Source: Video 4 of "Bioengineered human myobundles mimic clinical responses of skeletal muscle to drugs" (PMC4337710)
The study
The authors grow primary human myogenic cells, from muscle biopsies or a commercial source, in a fibrin/Matrigel gel on a frame to form small three-dimensional muscle tissues ("myobundles"). They test how these respond to electrical stimulation and to drugs.

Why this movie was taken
It is part of the tests of calcium handling. Before the tissue was made, the cells were transduced with the calcium sensor GCaMP6 under the muscle-specific promoter MHCK7, so the signal comes from muscle fibres and is brighter when calcium is higher. It is shown in greyscale. Caffeine, which acts on ryanodine receptors, is added to the bath as a bolus; the methods say 60 µl of drug solution at 5 s of recording. The dose, donor and culture age for this movie are not stated. Single panel, after an opening title card. Real time, 66 s in all; no printed clock is seen in the frames checked, and whether the 5 s counts from the end of the card is unsure. Field of view 2 × 2 mm.

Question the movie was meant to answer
Does the GCaMP6 signal in the myobundle change after caffeine is added, and if so how, when and where?

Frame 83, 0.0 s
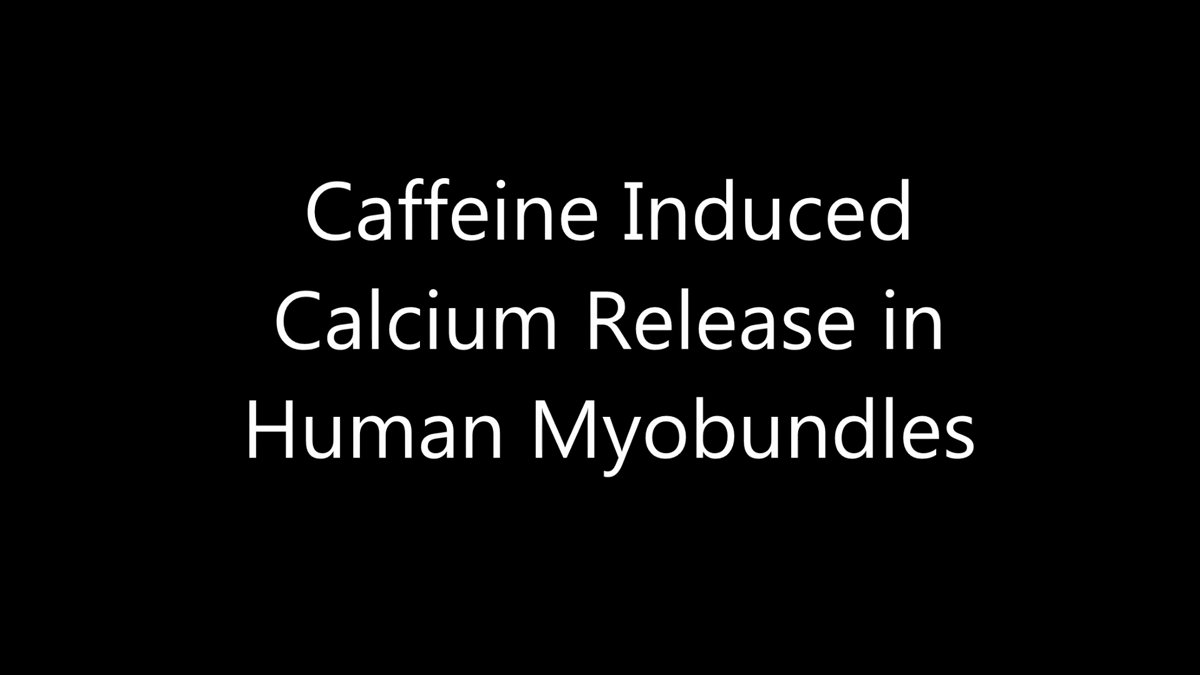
The myobundle is a small engineered human muscle: myogenic cells fuse within a fibrin/Matrigel gel into multinucleated myotubes, which tension across the frame normally aligns along one axis. In skeletal muscle, calcium is stored in the sarcoplasmic reticulum. An action potential moves the voltage sensor Cav1.1, which opens ryanodine receptors (RyR1) by mechanical coupling; the released calcium binds troponin C and permits contraction, and SERCA pumps then return it to the store.

Caffeine bypasses the electrical step. It crosses the membrane and sensitises ryanodine receptors so that they open even at resting calcium, so a response would indicate a loaded store and working release channels without testing excitation. GCaMP6 driven by MHCK7 restricts the readout to differentiating muscle cells and fibres, and reports cytosolic calcium rather than the store itself. Because the bolus must mix and diffuse into a thick tissue, onset may differ between fibres, and any contraction could shift them through focus and alter brightness.

The state of the muscle cannot be judged yet, because only the title card is showing. Its words "calcium release" are the authors' interpretation; resting signal, fibre alignment and any spontaneous activity must be read from the first tissue frames before caffeine acts.

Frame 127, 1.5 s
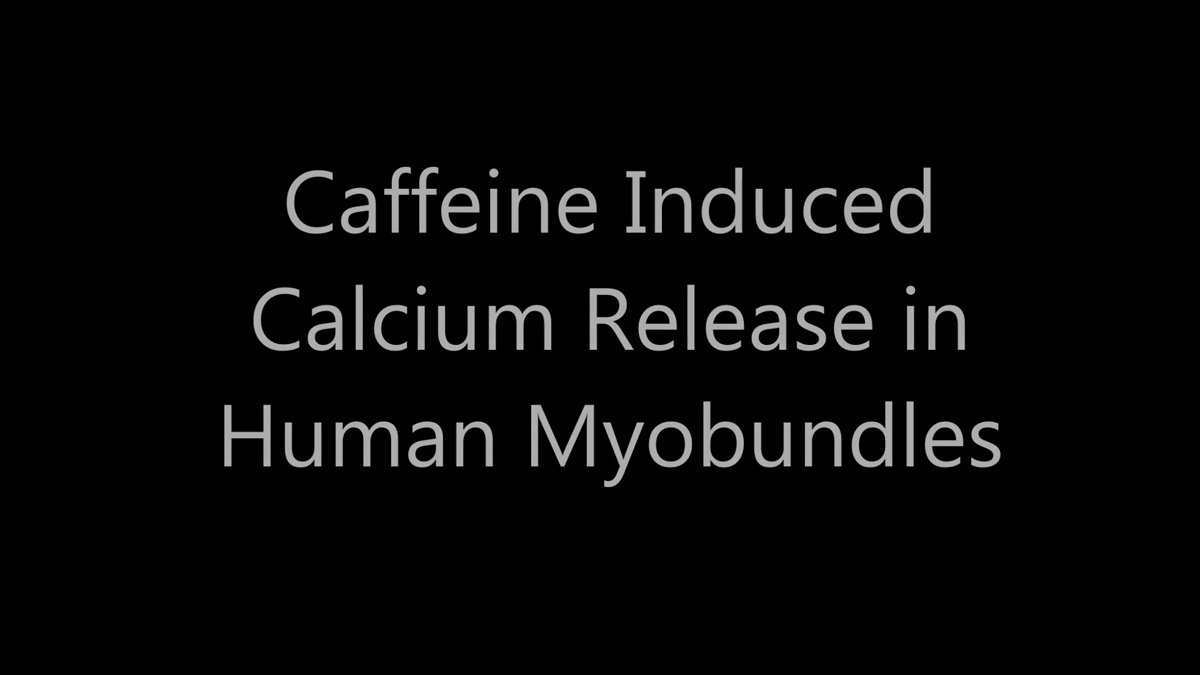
The muscle fibres have still not been shown, so this interval tells us nothing about their calcium; only the title card is present, and its fading is an editing transition, not a loss of GCaMP6 signal.

The card does bear on timing. If the 5 s before the caffeine bolus counts from the first tissue frame, the fibres should offer several seconds of rest after the card clears; if it counts from the start of the file, the baseline will be shorter. That baseline matters because GCaMP6 brightness depends on how much sensor each fibre expresses as well as on its calcium, so a bright fibre at rest need not be a calcium-loaded one. Each fibre therefore has to be compared with its own resting level, and any spontaneous transients before the bolus would have to be separated from release driven by caffeine.

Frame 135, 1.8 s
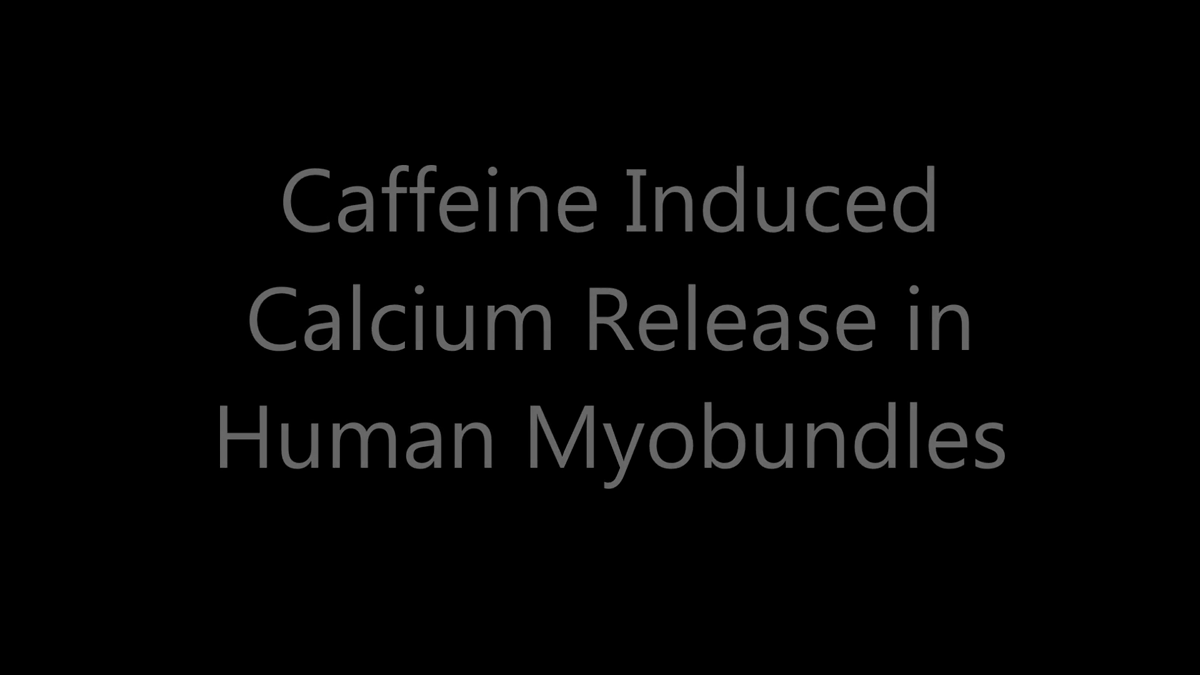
The muscle fibres are still out of view: the title card goes on fading and no tissue has appeared, so nothing can yet be said about GCaMP6 signal, resting calcium or contraction, and the fibres' baseline has not begun.

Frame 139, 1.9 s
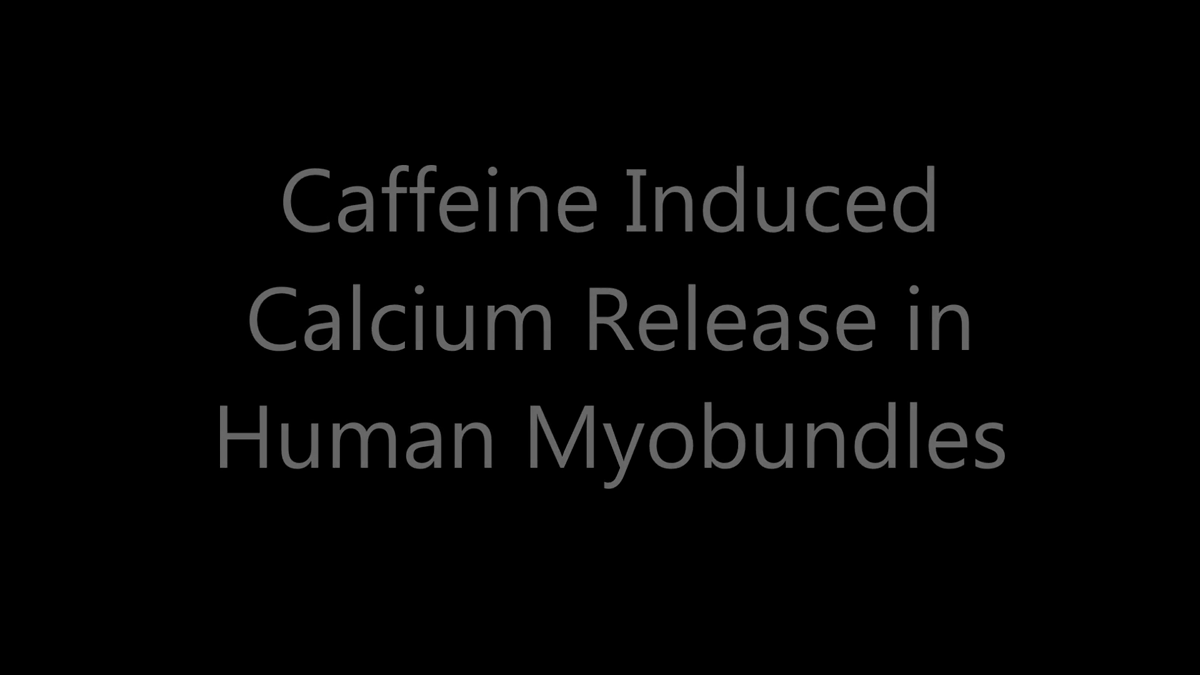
The muscle fibres remain unseen: only the dimmed title card is present, essentially unchanged over this tenth of a second, and even the brightened frame shows no trace of tissue behind the lettering. The interval therefore says nothing about the fibres' resting calcium, their calcium stores or any contraction, and the dark background should not be read as low GCaMP6 signal. The fibres' baseline can only start with the first tissue frame.

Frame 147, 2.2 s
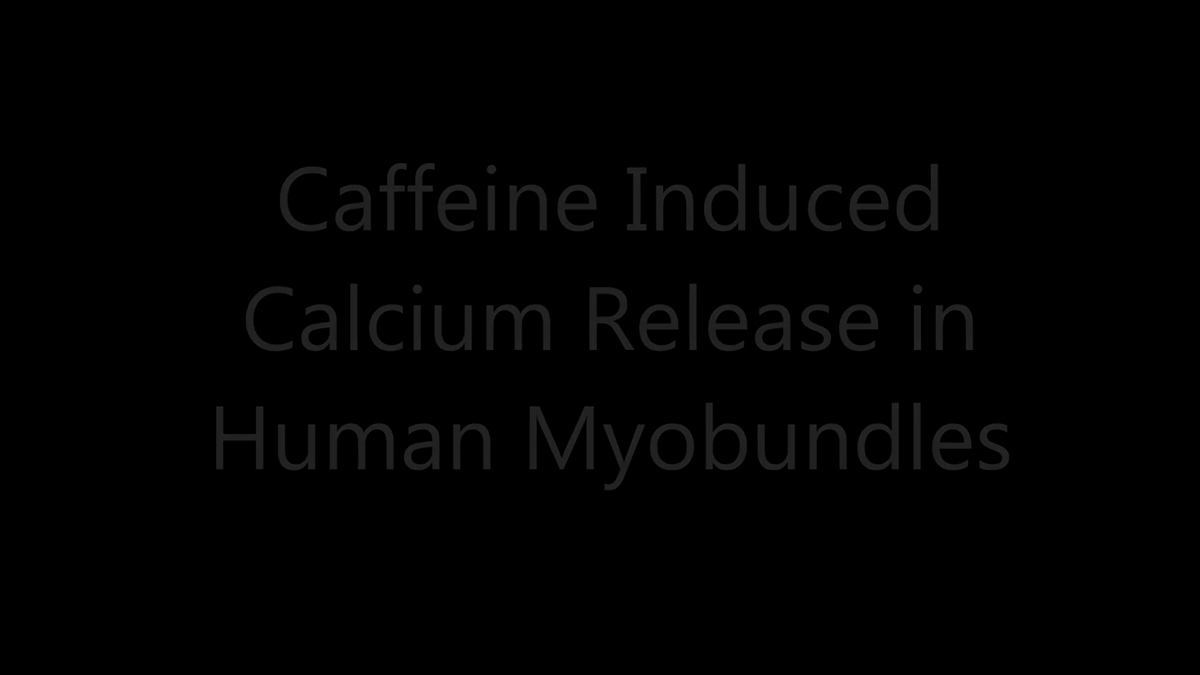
The muscle fibres are still not in view, so this interval adds nothing about their resting calcium, their stores or any contraction. The title card has faded almost to black, and even strong brightening reveals no fibre signal behind the lettering, which means the card is not yet cross-fading into tissue and the fibres' baseline has not started.

If the 5 s before the caffeine bolus counts from the start of the file, whose card began to fade in almost 3 s before time zero, that time is already used up and the fibres would appear with the drug going in; if it counts from the first tissue frame, the full baseline is still to come. When the fibres do appear, any rise in brightness during the first moments could be the fade-in of the picture, so it should not be taken as GCaMP6 reporting a calcium rise until the image has settled.

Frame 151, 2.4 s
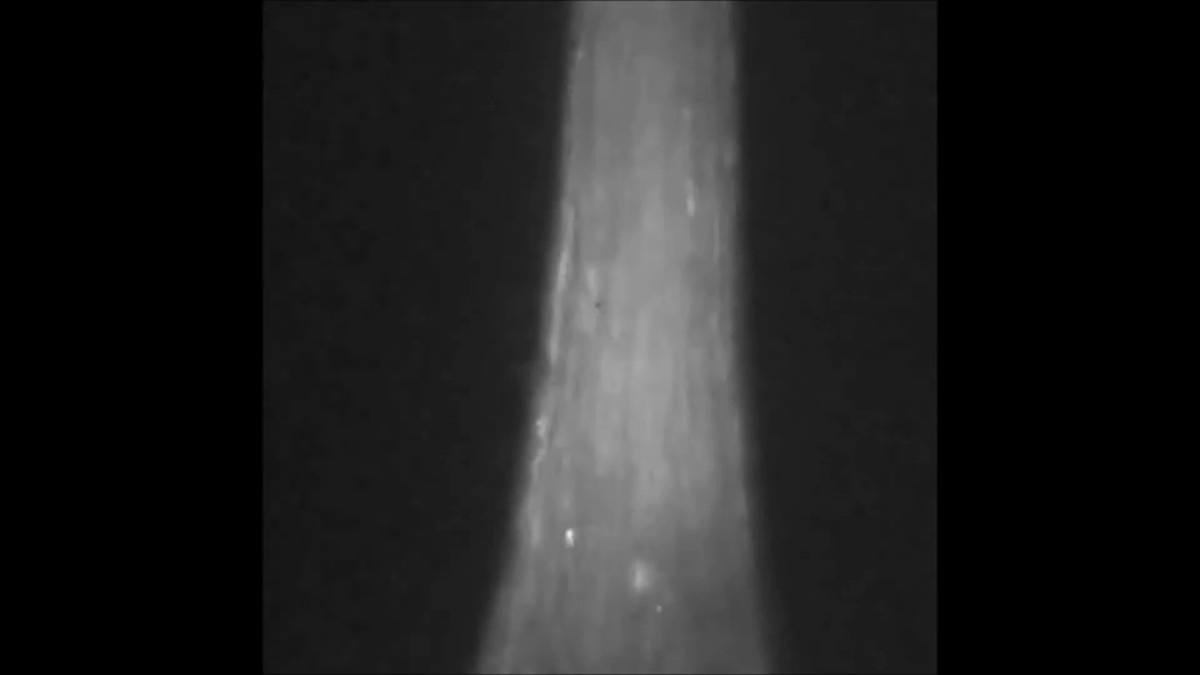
The muscle is now in view and gives its first baseline: a compact myobundle whose fibres run parallel along its length, as the fine lengthwise streaks of GCaMP6 signal show. Such alignment is expected when myotubes fuse under tension. The bundle is roughly 0.5 mm wide at its narrow end and flares toward the other, probably nearer its attachment to the frame.

The MHCK7-driven sensor is already visible across the tissue, so muscle cells are expressing it widely, but one frame cannot separate resting calcium from sensor amount, tissue thickness or out-of-focus light. The brighter mid-region is therefore not evidence of calcium release. A few bright spots and edge strands may be high-expressing or calcium-overloaded damaged cells, or autofluorescent debris.

The tissue cuts in abruptly from black, without the gradual fade-in I had cautioned about. Its appearance is an edit, not a response, and contraction or spontaneous transients cannot yet be judged.

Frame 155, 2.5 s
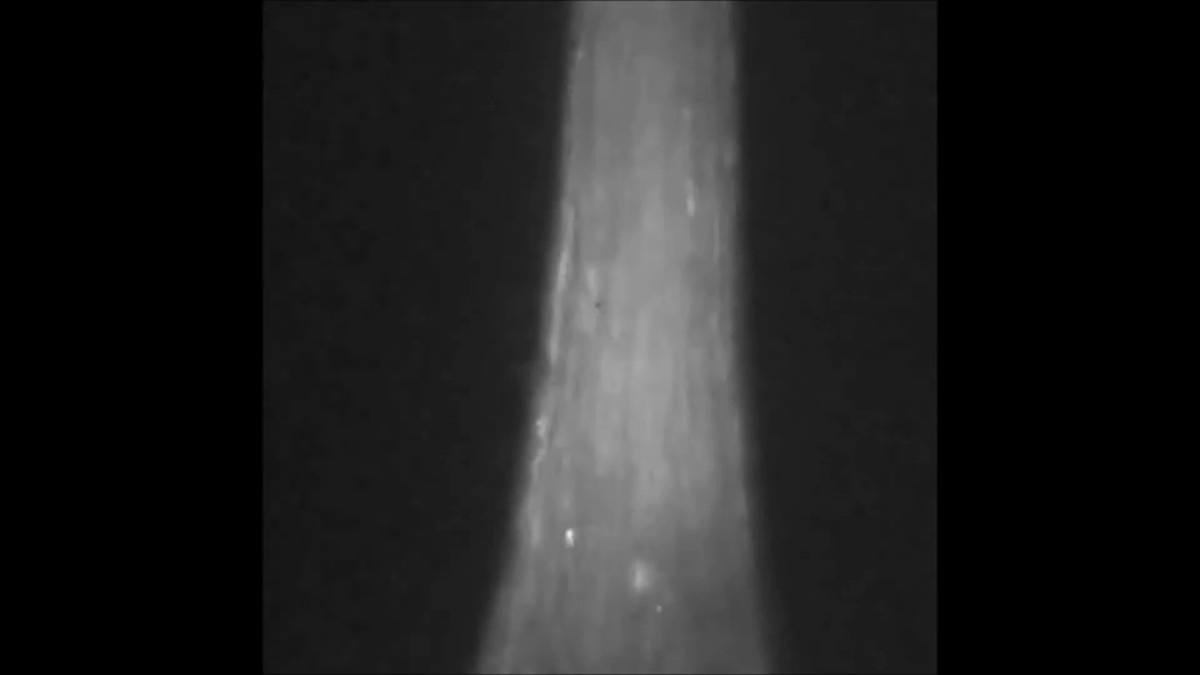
The myobundle is at rest over this tenth of a second: GCaMP6 signal is unchanged along the fibres, and the edge strands and bright spots keep both their place and their brightness, so there is neither a calcium transient nor a shortening to report. The only differences lie in the empty bath beside the tissue and are no larger than image noise.

A tenth of a second is a weak test. In skeletal muscle a twitch transient rises within milliseconds, but GCaMP6 lags and decays over hundreds of milliseconds, so a strong spontaneous event starting here would probably have begun to show, whereas slow drift in resting calcium would not. The steady signal fits fibres whose release channels are mostly closed while SERCA offsets leak, though the frames cannot show that balance. It also says nothing yet about how full the stores are, which is what caffeine will test.

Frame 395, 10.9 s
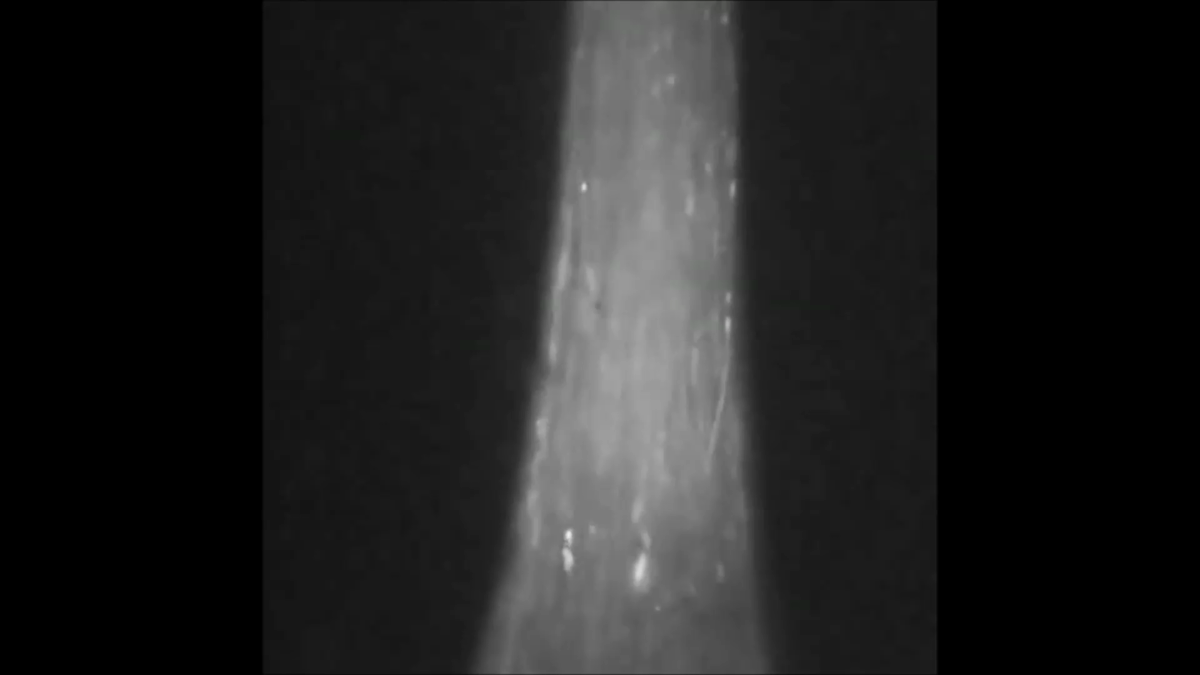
Caffeine has reached the muscle, and the first cells are raising their calcium one by one, while most of the bundle has yet to respond. At about 4.0 s the whole bundle sways sideways by roughly 7 µm at its narrow end, less in the flare, and largely settles within a second with no rise in GCaMP6. The bolus stirring the bath probably pushes it; a spontaneous twitch should bring a calcium transient. Two cells in the flared region begin to brighten between about 4.7 and 5.1 s, just before the caption "100 mM Caffeine Added" appears at 5.5 s, so either the caption trails the bolus or these two rises are spontaneous. Points along one edge follow from about 5.8 s, and a thin strand there, probably a slender fibre, lights up over about 0.4 mm by 9.5 s. By 10.9 s, responders dot that side up to the narrow end.

This patchy spread fits caffeine opening ryanodine receptors first in superficial or sensitive cells as the drug mixes in. Osmotic or mechanical stress from the bolus could also contribute; whether 100 mM is the stock or bath concentration is unclear. Many responders are compact, perhaps short myocytes. The bundle's outline otherwise holds, so no gross contraction is visible.

The hazy spot in the flared region is one of the two first responders, so it is a responsive cell; the small sharp spot nearer the edge keeps its brightness while a cell against it lights up from about 8.4 s.

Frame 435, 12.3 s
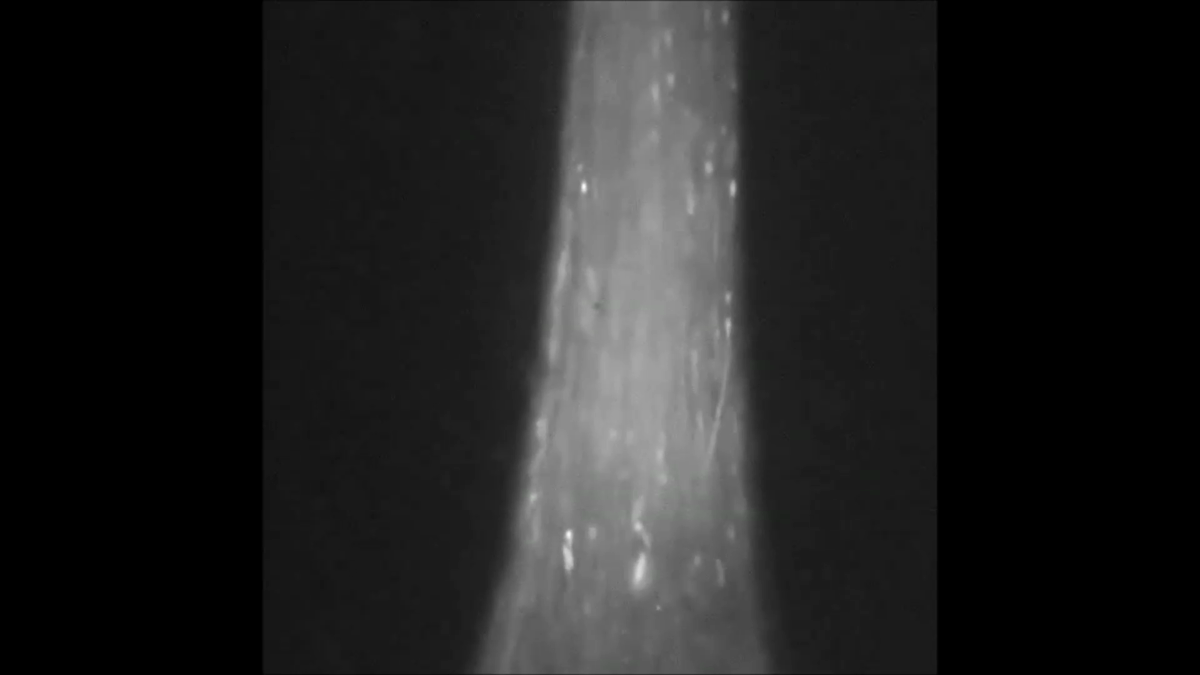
More cells are releasing calcium, and recruitment has moved beyond the edge that led the response. Over 1.4 s, GCaMP6 brightens in compact cells within the middle of the narrow end, beside the bright spot on the opposite edge, and across the flared region. There, a point just above the brightest cell strengthens from about 11.6 s and joins its neighbours in a kinked chain, either one irregular cell filling in or several adjoining ones.

Cells that responded earlier stay bright. That fits caffeine holding ryanodine receptors open so that leak outpaces SERCA uptake, although slow GCaMP6 decay may add to it. The scattered order suggests that cells reach threshold individually, as local drug exposure or sensitivity allows; no wavefront crosses the tissue.

The long parallel fibres making up most of the bundle do not yet stand out as separate bright streaks, but the diffuse signal between the responders has begun to creep up, to just under a tenth above rest at the narrow end and about half that in the centre and flare. Deeper or weaker cells are therefore probably starting to respond, though glow from the bright cells may contribute. The bundle's outline is unchanged, so there is still no visible contraction.

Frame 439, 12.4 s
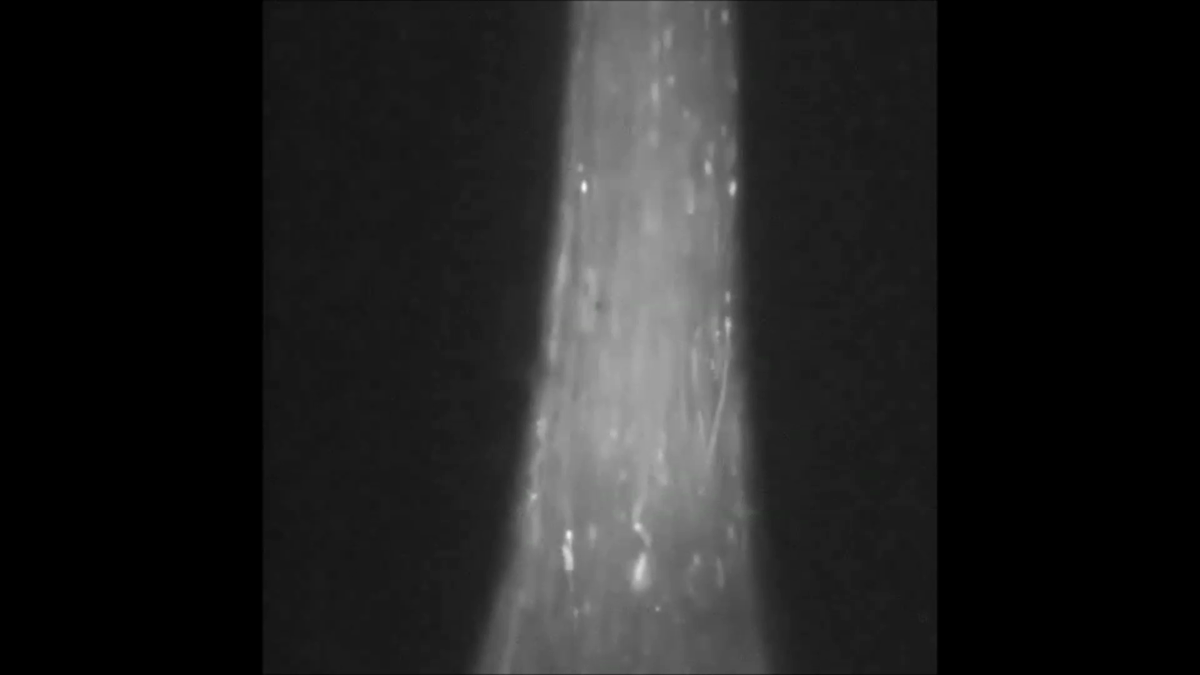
The muscle's calcium response holds steady over this tenth of a second: the brightest responders keep their GCaMP6 signal, as expected if caffeine is still holding release channels open, and the bundle's outline shows no contraction.

Small cells do appear beside the slender edge fibre, with a finer strand converging on its lower end, and a thin tail shows below one bright cell in the flared region. These appear in a single frame, together with fresh grain across the tissue and empty bath, so the video encoding has probably refreshed its detail. The cells may have raised their calcium gradually over the preceding second or so. A compact cell near the narrow end looks dimmer by the same step, so its decline cannot be timed either.

My earlier reading of scattered, individual onsets needs a caveat: for faint cells, the order may partly reflect when the video updated them. Recruitment around the edge fibre remains plausible.

